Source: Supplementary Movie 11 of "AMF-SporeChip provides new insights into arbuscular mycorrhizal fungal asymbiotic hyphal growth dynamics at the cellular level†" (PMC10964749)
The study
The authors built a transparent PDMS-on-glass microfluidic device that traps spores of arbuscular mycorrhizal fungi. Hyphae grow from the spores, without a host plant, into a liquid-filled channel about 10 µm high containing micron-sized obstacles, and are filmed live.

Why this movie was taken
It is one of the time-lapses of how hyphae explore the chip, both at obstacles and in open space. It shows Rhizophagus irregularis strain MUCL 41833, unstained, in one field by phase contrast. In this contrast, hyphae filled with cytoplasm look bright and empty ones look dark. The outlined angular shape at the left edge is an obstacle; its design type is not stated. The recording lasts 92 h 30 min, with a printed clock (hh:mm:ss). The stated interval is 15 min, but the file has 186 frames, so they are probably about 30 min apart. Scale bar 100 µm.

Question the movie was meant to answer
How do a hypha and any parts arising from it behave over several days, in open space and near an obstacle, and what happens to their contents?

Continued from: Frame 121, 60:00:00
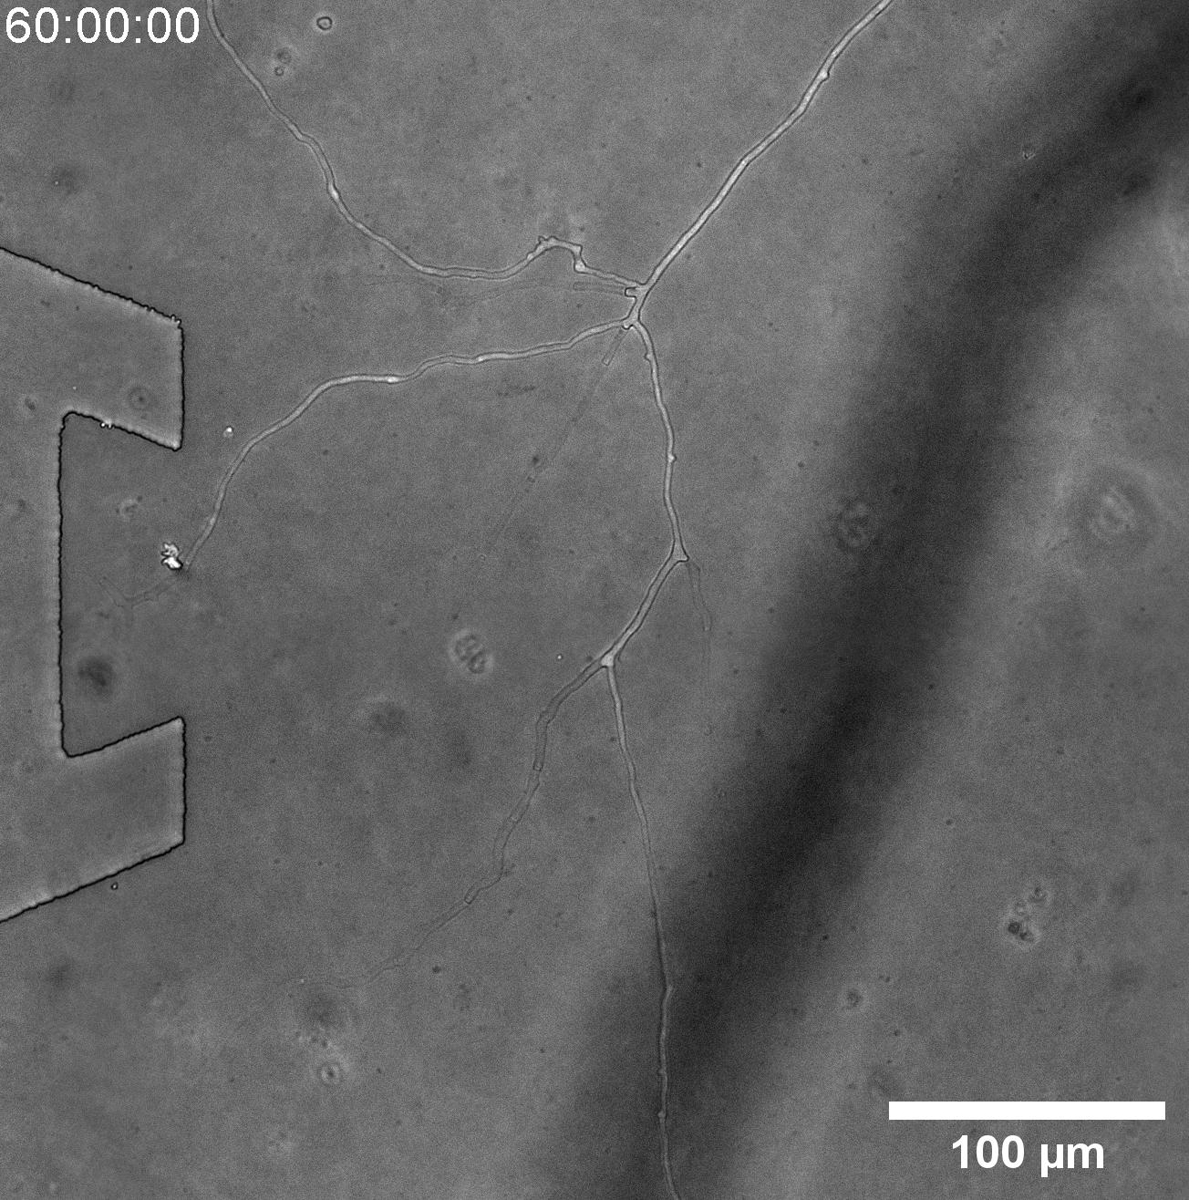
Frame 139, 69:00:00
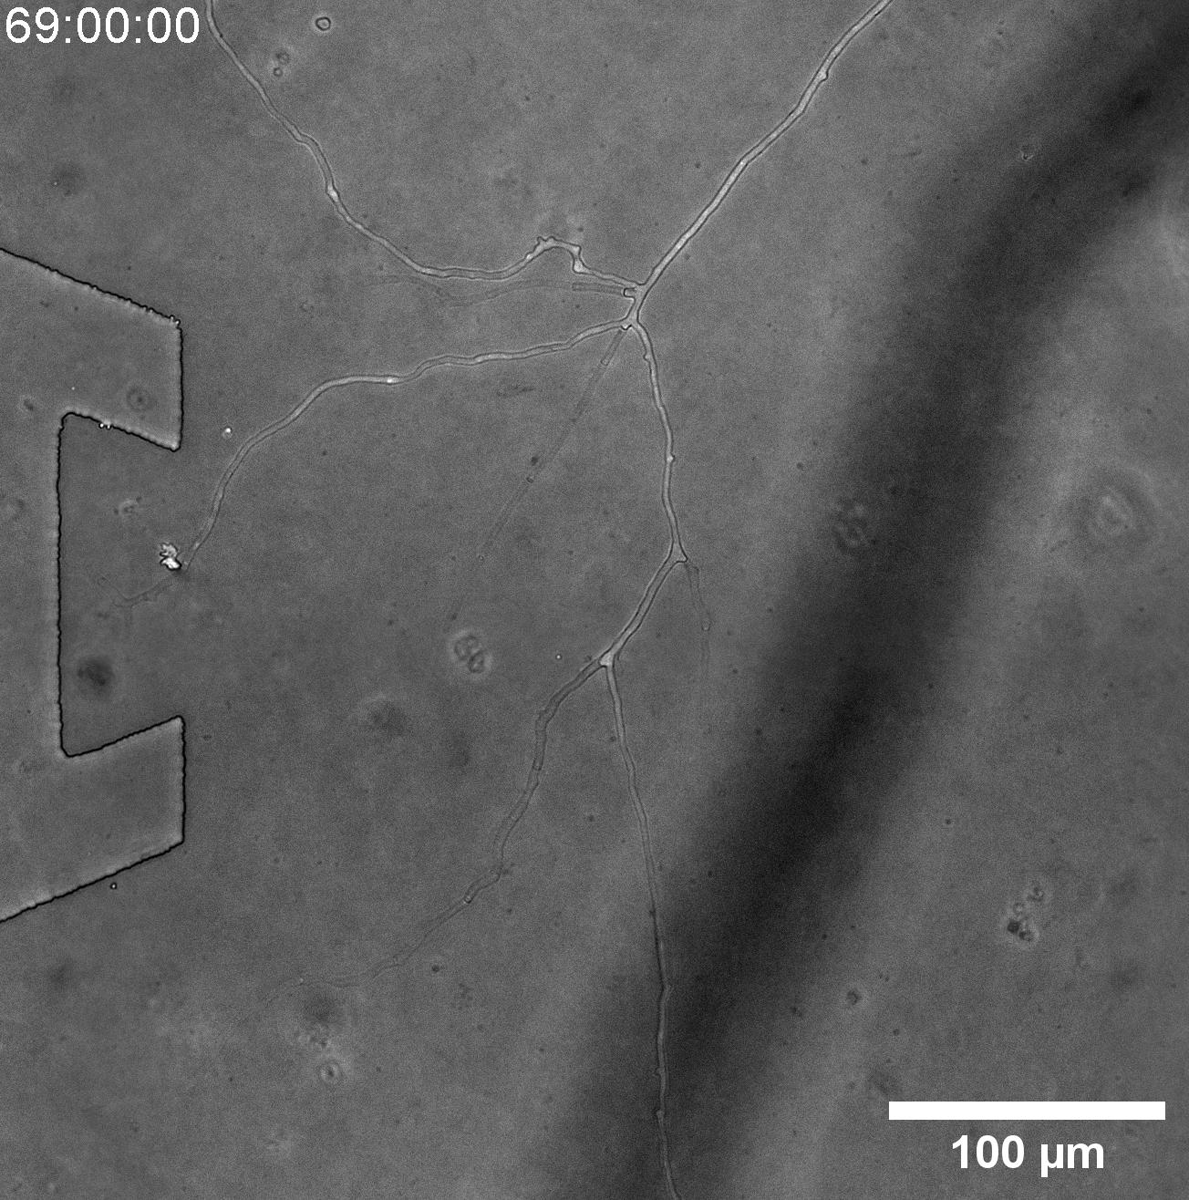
The fungus has gone quiet within this field, holding its cytoplasm in place without visibly growing or salvaging. Over 9 h no new tip appeared, and the end beside the particle stayed where retraction left it, now for about 12 h. Withdrawal of the blocked branch therefore stopped after a short stretch instead of continuing to the junction, as it did in the first obstacle-facing branch. A septum probably holds this end, though none is visible.

The parent and all three branches still carry contents, perhaps because two of them supply tips beyond the field, whose growth cannot be judged. The branches look slightly duller, which could mean thinning cytoplasm, but the empty tubes have become clearer, so a small focus shift is the likelier cause. Those abandoned walls persist with no sign of refilling or breakdown. This pause already exceeds the roughly 6 h between sealing of the long branch's end and the new branch behind it, but dormancy and permanent abandonment still look alike here.

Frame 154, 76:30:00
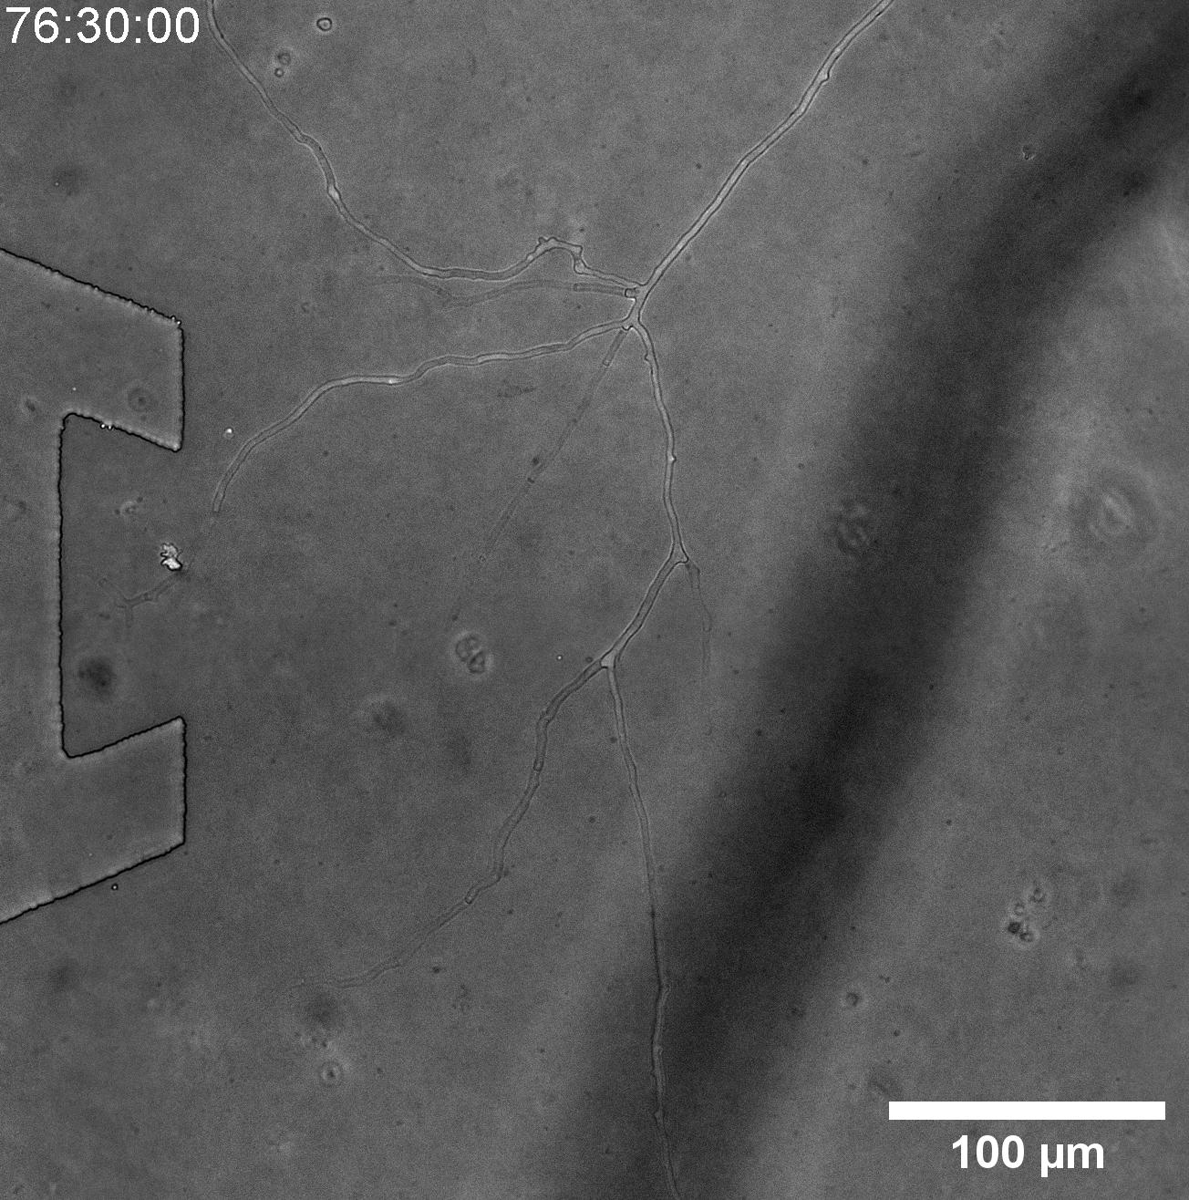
The fungus has resumed salvage at the blocked branch, ending a pause of about 15 h beside the particle. The filled end held there until 72:30, drew back about 22 µm within roughly an hour, and has since stopped at a clear, rounded boundary with only faint wall between it and the particle. The pause was therefore another holding stage, and quiescence here led to more withdrawal, not to regrowth as at the earlier distal swelling. The rounded end suggests a new septum, though none is resolved. The terminal stretch looked thin at 69:00 but was well filled again by 70:00, so contents were still shifting within this end, and thinning alone did not announce the step.

Withdrawal remains local: the parent and the other two branches stay filled, and no new tip appears in view. Their contents look greyer and their walls sharper, which could mean thinning cytoplasm, but the abandoned tubes changed in appearance too, so focus may explain it. Declining reserves without a host would fit, but are not shown.

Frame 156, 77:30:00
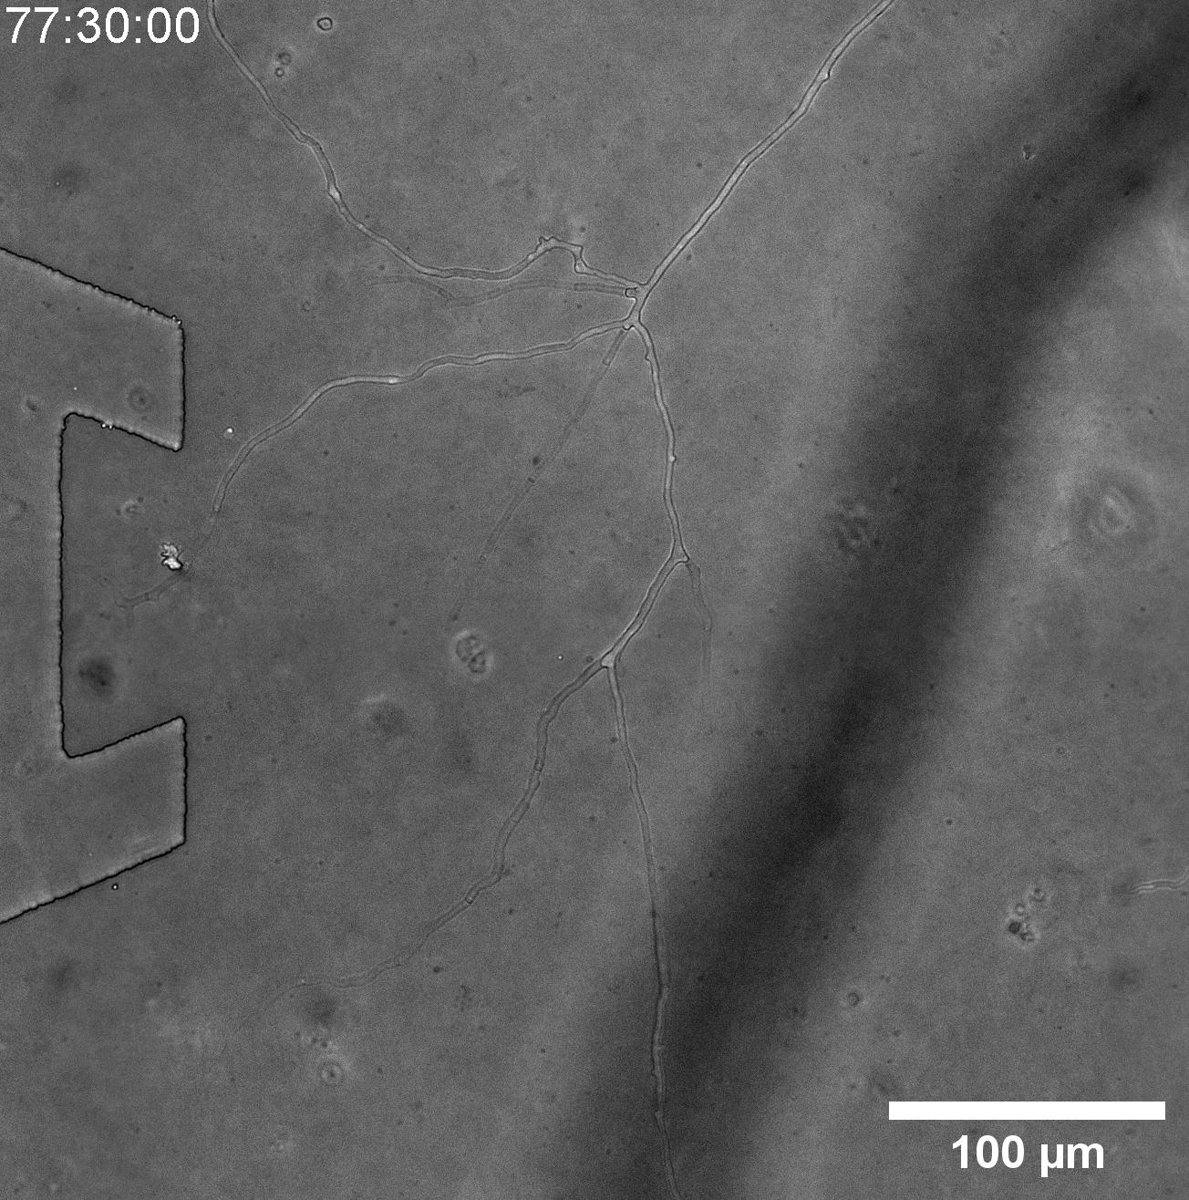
Active tip growth has reappeared in this field, from a hypha that is not visibly part of the network followed so far. A filled tip entered by 77:00, from the side opposite the obstacle, and already extends about 20 µm into open space, heading roughly toward the older hyphae. It gained about 15 µm in the last half hour, or about 30 µm/h, an ordinary pace for the tips seen here, so polar secretion is well supplied. It could belong to another part of the same mycelium that has curved back into view or to a different germinated spore. If it is the same colony, the long quiet seen here was local, and resources were being spent elsewhere.

The established network did not visibly change. The blocked branch's filled end has held at its rounded boundary, and the parent and other two branches keep their contents. The old tubes' crossbars and walls look sharper, but this is a focus shift and not refilling.

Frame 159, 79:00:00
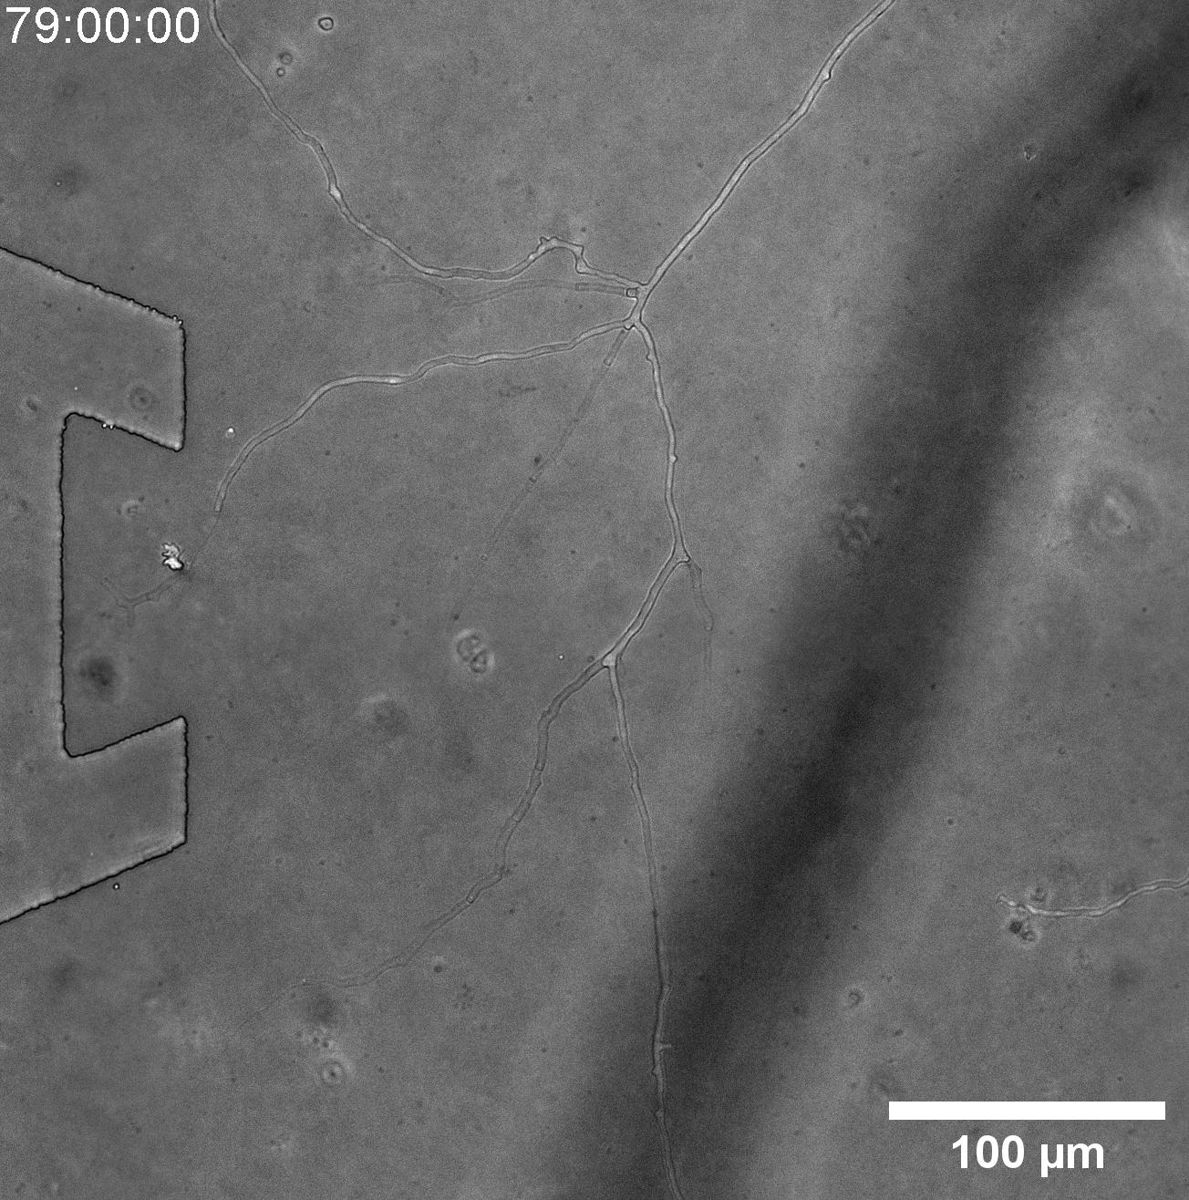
The newly arrived hypha keeps exploring, while the older network may be opening a new tip of its own. The newcomer has extended about 45–50 µm in 1.5 h, with its tube filled, so its polar growth is still well supplied. Its average of 30–35 µm/h is ordinary for this colony. It reached a small cluster of particles by about 78:30, where its course bends slightly. Its last half-hourly step seems shorter and its tip looks irregular, perhaps from deflection, early branching or adhering material.

On the unobstructed distal branch, a lateral stub about 5 µm long appears by 78:30 and persists at 79:00, far behind the tip that left the field. It is probably an incipient branch, and if so, this hypha still holds living cytoplasm despite its greyer look, and the local quiet is ending. It has hardly lengthened, so growth is not yet established.

The blocked branch's filled end holds at its rounded boundary, and the vacated tubes stay empty.

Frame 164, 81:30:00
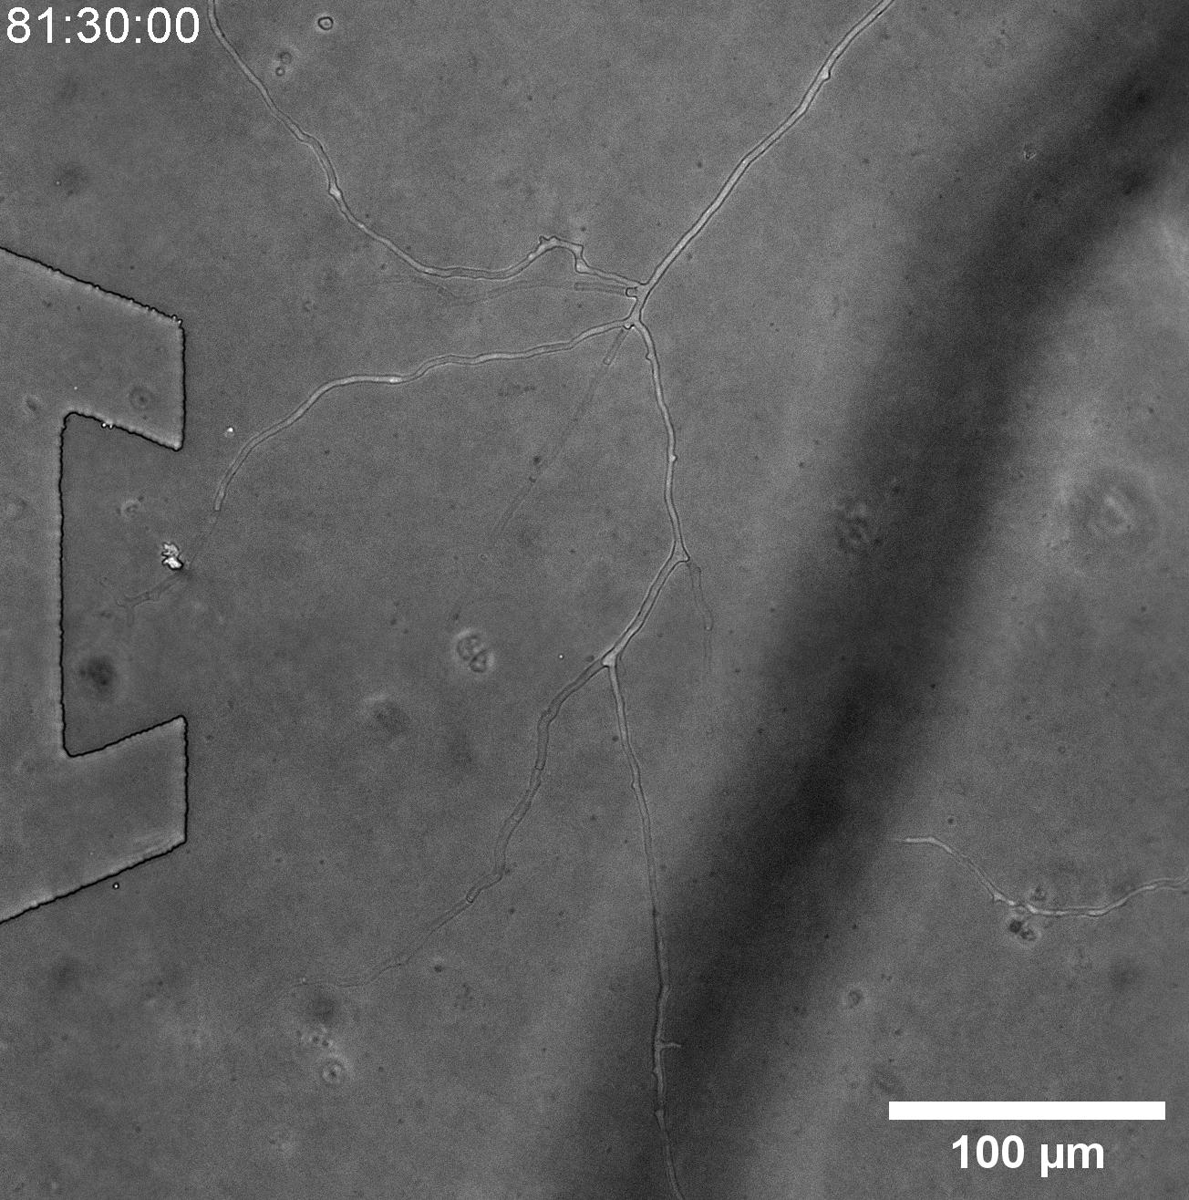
The newcomer hypha has turned away from the particle cluster and resumed exploring, but its advance appears to be fading. Its irregular tip was therefore a pause and reorientation, not an established fork. A small knob remains where the tip sat, and the filled tube leaves it at an angle, as expected if the secretory machinery at the apex shifted to one side. The hypha gained about 45 µm in 2.5 h, with its largest step by 80:00, smaller ones to 81:00 and little since. Its visible end now meets the dark shading, which could hide a thin extension, so a true stop is not certain.

The lateral stub on the distal branch has lengthened only slightly, to about 7 µm. This supports an incipient branch, but it has not begun the acceleration that earlier branches showed, perhaps because little cytoplasm is being directed there.

The blocked branch's filled end still holds, and no further salvage is visible. The abandoned tubes are fainter mainly through focus.

